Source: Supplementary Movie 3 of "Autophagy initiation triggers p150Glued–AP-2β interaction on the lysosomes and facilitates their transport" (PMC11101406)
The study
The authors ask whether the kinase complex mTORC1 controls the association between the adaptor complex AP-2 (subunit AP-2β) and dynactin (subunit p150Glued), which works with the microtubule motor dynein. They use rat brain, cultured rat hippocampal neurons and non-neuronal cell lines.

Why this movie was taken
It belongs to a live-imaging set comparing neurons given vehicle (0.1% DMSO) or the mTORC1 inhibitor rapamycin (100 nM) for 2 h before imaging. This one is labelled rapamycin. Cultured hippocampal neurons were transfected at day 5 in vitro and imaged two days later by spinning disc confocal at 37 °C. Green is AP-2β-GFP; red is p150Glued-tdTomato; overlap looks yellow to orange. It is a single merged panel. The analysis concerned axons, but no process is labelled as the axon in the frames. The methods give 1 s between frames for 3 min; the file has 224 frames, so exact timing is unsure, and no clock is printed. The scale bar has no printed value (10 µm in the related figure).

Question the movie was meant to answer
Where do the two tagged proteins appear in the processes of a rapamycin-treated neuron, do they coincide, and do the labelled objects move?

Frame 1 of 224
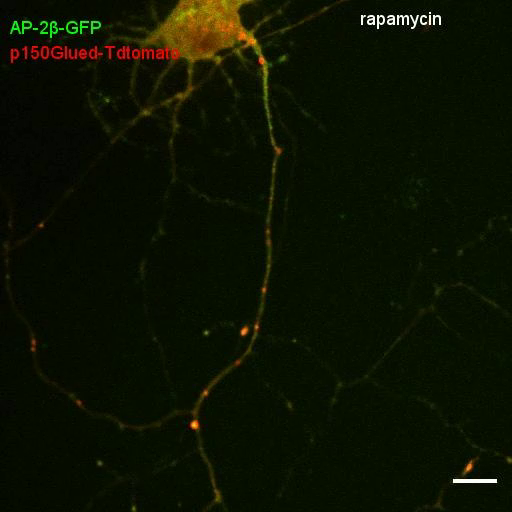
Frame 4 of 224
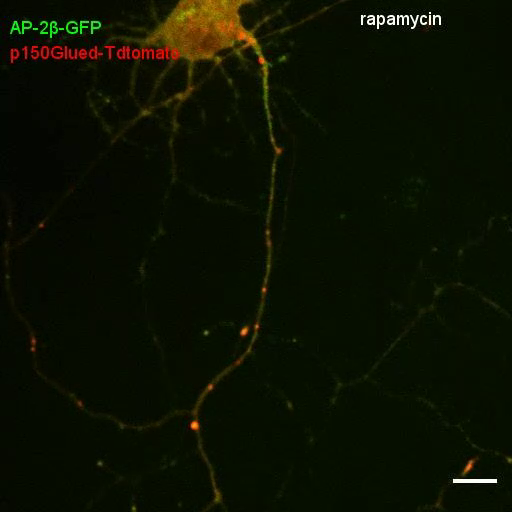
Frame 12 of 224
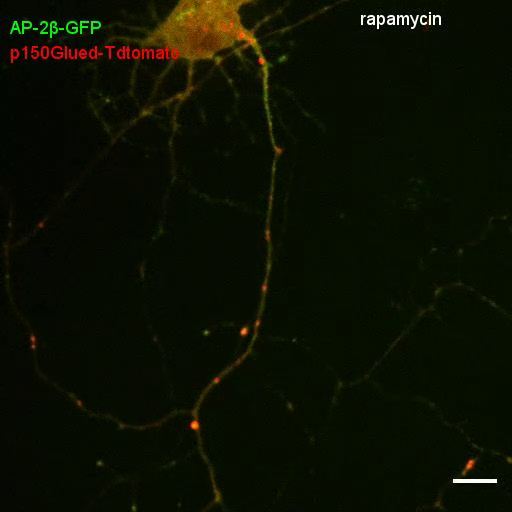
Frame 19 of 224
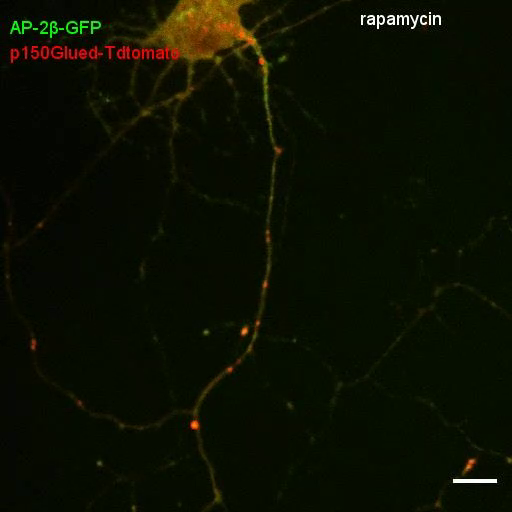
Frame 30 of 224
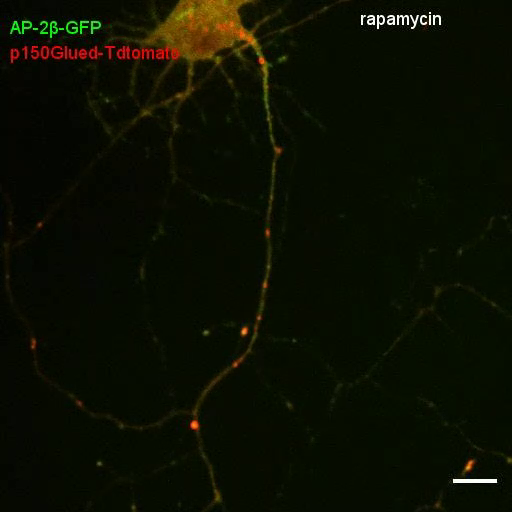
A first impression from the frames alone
Different carriers appear to stall at the same places along the shaft. Seen by eye in the close-ups: the carrier nearest the branch pauses around frames 104-115 close to where another punctum was parked at the start. It pauses again near frame 128 where the next punctum rested around frames 39-45, and stays parked over about frames 163-204 close to where the front member of the lower pair had slowed around frames 64-71. The notes treated most stalls as specific to one carrier; this suggests fixed stall sites as well. Inference: local features such as microtubule ends, varicosities, mitochondria, actin patches or membrane AP-2 sites could set pause positions. With few carriers and several stops each, coincidence is a real possibility.

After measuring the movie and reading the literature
Shared stall sites not shown in this axon
In one rapamycin-treated axon two carriers do stop close to where another had stopped, but at 6 of 9 stop places the other carrier ran straight through, and the number of matches is what chance would give, with too few carriers to rule out real stall sites.

The claim needs two tests: do stops of different carriers cluster, and do they lie on a structure? The second cannot be run, because no microtubule end, bouton, mitochondrion or actin is labelled. The first came out against the claim, with low power.

The movie shows carriers of AP-2β and p150Glued moving toward the soma along what Fig. S1A indicates is the axon, in runs and stalls. Drift is at most 0.1 px and no frames repeat. Five carriers could be tracked on the shaft.

Of the reader's three coincidences, one is good: the lead carrier slows within about 1 px of where another first sat. One is a six-frame hesitation. One matches a brief, drifting position of the front member of the pair, not its long stall about 1 um away, which the lead carrier crossed in four frames.

Counted over all eligible stop places, the other carrier stopped at 3 of 9 and ran through 6; the three are two distinct places. Against randomly shifted stops, 0 of 48 settings are significant. The DMSO axon is similar: 2 of 9 stopped, 7 passed.

Several measurements lean the other way. At 1 px tolerance there are 4 of 14 matches where 1.5 are expected (p=0.18). One pair's dwell profiles correlate at 0.46 (p=0.10). In a TrkB-set axon the one testable pair shares 4 of 5 stops, though only 1 of 24 settings falls below 0.05. Power is 25-60% even if every stop were at a shared site. So the data fail to show fixed sites; they do not exclude them.

A variant, capture by dim stationary spots, fails for 7 of 7 carriers.

The source paper plots this axon's kymograph (Fig. 1C) and counts objects and mobile objects, but I found nothing on where they stop. Shared pause sites are known elsewhere, most closely for vesicle precursors in worm axons (PMC7873188) and for amphisomes at boutons in hippocampal axons (PMC6884526). Nothing is left as new.

Seen: stop positions, passes, chance-level matching. Inferred: independence of pauses (about 0.55). Main rival: probabilistic shared sites (about 0.3). 'Not real' here means that clustering above chance was not found in this axon, no more.

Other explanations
1. Probabilistic fixed sites (microtubule ends, nascent boutons, actin): about 0.3. For: known elsewhere; microtubule-end sites are passed by about 73% of vesicles, so 6 of 9 passes fits them too; the TrkB pair leans this way. Against: matches at chance in the rapamycin and DMSO axons. Untested: no marker.

2. Capture by pre-existing dim stationary AP-2/p150 spots: about 0.08. For: B/C dwell 32 frames at a spot at 218, D ends the movie there, A slows at a spot at 148-149, L2 stops at a spot at 139. Against: 0 of 7 carriers dwells near static spots more than shifted spots predict (p 0.13 to 0.72); L1 crosses spots at 80 and 60. The spot list includes some of the carriers' own stall positions, which biases toward a match.

3. Queueing or merging: C slows at about 240 behind B, they merge near 230 and two objects separate near frame 124 (seen). This may set that pair's pause; it cannot explain D, which arrives after they left.

4. Drift, dropped frames or compression: below 0.02.

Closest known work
Nearest: PMC7873188 (passages read). C. elegans synaptic vesicle precursors pause repeatedly at the same positions, taken as microtubule ends; at least 10 traversing and 5 pausing vesicles per site, about 73% traverse, places with an already stalled vesicle excluded. Same: repeated pause positions in an axon. Differs: cargo, organism, many vesicles per site.
PMC6884526 (passages read): retrograde SIPA1L2/LC3 amphisomes in rat hippocampal axons stop preferentially at labelled active boutons. Same: cell type, related dynein cargo. Differs: boutons labelled.
PMC5385568 (passages read): AP-2 moves retrogradely with LC3; over 80% of stationary axonal AP-2 puncta are at synapses. Same: cargo. Differs: repeated stall places not described in the passages read.
PMC6823667 (abstract only): review of crowding by stalled organelles.
What is left as new: nothing shown. An AP-2β/p150 carrier case would be new in detail only, and is not demonstrated here.

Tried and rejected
Drift or spliced frames. Dwell-profile correlation. Pause-position shift test in the rapamycin axon, 24 settings, then 24 more with tolerances 1-8 px. Same test in the DMSO axon and in one TrkB pair. Static-spot capture, 7 carriers. Power simulation with planted shared sites. Left-branch kymograph: its two tracked carriers cover different stretches, so no shared-site test. Limits: tracks were hand-seeded; the tracker snapped between carriers at about frames 76 and 131, so those parts were cut before testing; only three carrier pairs overlap.

